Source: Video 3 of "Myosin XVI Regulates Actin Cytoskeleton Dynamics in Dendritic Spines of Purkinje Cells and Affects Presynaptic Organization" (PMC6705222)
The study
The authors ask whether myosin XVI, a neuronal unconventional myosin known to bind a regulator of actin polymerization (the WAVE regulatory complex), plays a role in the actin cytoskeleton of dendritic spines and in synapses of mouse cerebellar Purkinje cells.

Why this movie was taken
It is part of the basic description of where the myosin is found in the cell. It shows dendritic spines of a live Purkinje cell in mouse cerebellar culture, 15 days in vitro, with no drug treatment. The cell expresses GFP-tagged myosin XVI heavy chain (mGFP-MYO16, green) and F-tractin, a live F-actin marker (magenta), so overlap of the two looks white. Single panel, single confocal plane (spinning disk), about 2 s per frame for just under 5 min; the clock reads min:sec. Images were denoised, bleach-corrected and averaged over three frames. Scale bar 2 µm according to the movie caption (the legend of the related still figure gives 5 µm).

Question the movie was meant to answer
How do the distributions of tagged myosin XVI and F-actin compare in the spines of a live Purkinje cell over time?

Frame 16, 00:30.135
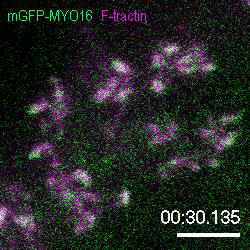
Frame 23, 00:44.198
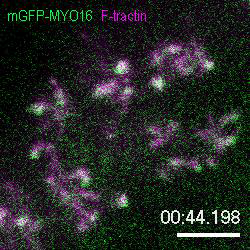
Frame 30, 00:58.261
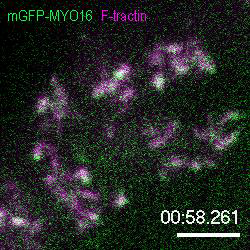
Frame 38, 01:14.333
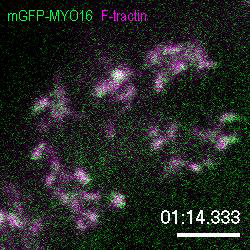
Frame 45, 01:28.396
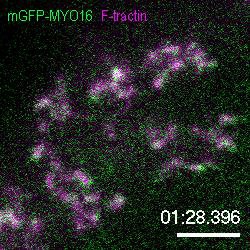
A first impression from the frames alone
The myosin-rich side of a swinging spine head may point to where the head moves next. Seen in frames: this head follows a long path. It shifts slightly up-left and back (about frames 11-22), drifts down-left (about 23-45), moves up-left (53-64), then back to the right and down (72-93), covering several tenths of a micrometre each way. Myosin XVI is biased up-left near frames 13-17, lower-left near 22-30, up-left near 55-64, up-right near 76-80 and lower-right from about 89, with compact mixed states between. The notes treat these as rebuilt polarities. Read against the trajectory, the bias roughly matches the current or next direction, and the lower-left bias appears before much of the down-left drift. Known: myosin XVI binds the WAVE complex, an Arp2/3 activator, and Arp2/3 pushes membranes in other cells. Inference: myosin may mark a mobile protrusive front that steers the head, or it may be carried to the leading membrane. The bias changes direction, so one fixed channel offset cannot explain it. A delay between sequentially imaged channels should give only a small offset at these speeds.

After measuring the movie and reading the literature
Myosin bias follows one spine head's motion
In 1 of 33 tracked Purkinje spine outlines, chosen because it stood out, the myosin-rich side turns as the head moves but slightly after it, and the weak average match across spines is no more than a plausible one-second delay between colour channels would give.

The claim that myosin XVI points to where a spine head will move next fails its count: after allowing for a half-frame channel delay, 0 of 29 testable tracks, including the chosen head, show bias predicting motion four frames ahead. The decisive experiments (simultaneous cameras, two colours on one protein, z-stacks, a WAVE-binding mutant) cannot be run on this movie, so mechanism is untested.

What is seen is a single head that wanders over probably more than a micrometre while its myosin-rich side turns. Tracking and two ways of measuring the offset confirm the reader's directions: left, down-left, left and slightly up, right, then down-right. Noise and a fixed registration error do not make it turn. In frames 11-93 offset and velocity correlate at 0.70, above all 474 substitutes from other tracks. But the peak lies at simultaneous to slightly earlier motion, and at reversals the bias turns some seconds after the head. In the rest of the movie the match weakens to 0.25.

Across 33 tracks, with about 20 present at once, the mean match is only 0.10. A movie with no tagged myosin, F-tractin against a volume filler, gives the same 0.10, and myosin against filler 0.18. A green-after-magenta delay of roughly half a frame would cancel all three. This is plausible, not proven: a delay can always cancel a positive mean, a pure delay would give stronger, symmetric correlation than observed, regional leads differ, and Methods do not give channel timing.

I also tested whether myosin in general trails motion. The pooled data appeared to say so, but the shape changes with the channel used for tracking: nearly flat with the F-actin track, strongly trailing with the myosin track. It is a measurement coupling and I withdraw it.

The chosen head keeps a residual after half-frame correction: 0.62 with motion four frames earlier, 0.51 with current motion, 0.28 with later motion. Selection among tracks brings the best of these to about 0.06, and a full-frame correction reduces the current-motion value to 0.22. Tilt or unequal ends of the head remain possible.

The source shows co-localization only, in Fig 2F and the text. Its perturbations measure area and intensity, not displacement; knockout has no effect on area fluctuation, while one of two knockdown constructs lowers it. The nearest related paper opened is on myosin X, which gathers at leading edges after actin. What remains new is a one-head description, of low interest until simultaneous imaging repeats it.

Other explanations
1. Myosin XVI steers the head. For: raw r 0.70 in this head; binds WAVE; knockdown KD5 lowers spine area fluctuation (Fig 4J, one of two constructs). Against: bias is simultaneous or late; 0 of 29 tracks predictive at +4; knockout and KD3 do not change area fluctuation (Figs 3J, 4J). None of these panels measures head displacement. About 4%.

2. Myosin ends up, or F-actin lags, opposite ways after displacement, so the bias trails motion. For: this head 0 of 474 at -4; a second track starting at (197,123) r 0.54, also 0 of 474; 6 of 29 tracks p<0.05. Against: those counts use joint-channel tracking, which is biased toward past lags, and the best window of each other track; with magenta-only velocity the pooled corrected value is 0.06±0.04; this head was selected. About 10% as a general behaviour.

3. Tip-base geometry or tilt. For: offset moderately aligned with the head long axis (nematic 0.47, shift-null SD 0.20). Against: head nearly round (1.09, no frame above 1.25); direction away from the cluster does not match (mean cosine -0.15), although fluctuations correlate 0.38 and it has a standardized weight of 0.87 in a regression beside velocity 0.64. So geometry is not excluded; out-of-plane tilt is untestable. About 30%, can coexist.

4. Chance alignment of slow signals in the most striking head. Selection-adjusted p about 0.06 at best. About 45% for the residual.

5. Static offset, noise, nonlinear display: rejected as full account (noise r 0.01; nonlinear r -0.46).

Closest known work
NEAREST OPENED: PMC6705222 (source; same cells and probes): co-localization and changing clusters, no direction. PMC5651867 (myosin X, passages read): actin and Arp2/3 gather at the leading edge slightly before myosin X, and later filopodial extension can change direction; same theme of a myosin arriving at a protrusive site after actin, but a different myosin, cell type and structure.
Also opened by passages: PMC2771285 (single-actin tracking in hippocampal spines): F-actin moves heterogeneously, retrograde and anterograde together, net retrograde about 138 nm/min; no myosin XVI, no head displacement in the passages read. PMC7464383 (myosin XVI review): cites the source for spine localization; no polarity in the passages read.
Listing only: PMC7078677 (model of spontaneous spine shape fluctuation). Chazeau 2014 and Hotulainen 2009 are cited in the source, not opened.
LEFT AS NEW: only a single-head description of myosin XVI/F-actin polarity turning within a moving spine head.

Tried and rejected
- My own first pooled reading, that myosin generally trails motion, was dropped: its lag shape follows the tracked channel.
- Regional time cross-correlation: no uniform lead, fits poorly constrained.
- Cancelling the lag-0 mean by a delay: accepted only as consistency across movies, because it is partly circular.
- Whole-field drift at most about 0.7 px per 10 frames.
- Noise and nonlinear simulations do not reproduce the effect; the simulated delay is detected in all three movies, so the measurement works.
- Over-correction by one frame makes the pooled correlation negative in all three movies (-0.155, -0.127, -0.106) and reduces this head to 0.22, so the head's residual depends on the assumed delay.
- Second window: in frames 94-148 this head's raw r falls to 0.25 at lag 0, 0.39 at -4 and -0.02 at +4.
- Caveats: compressed, colour-subsampled, three-frame averaged data; joint tracks overlap; interpolation slightly smooths green.

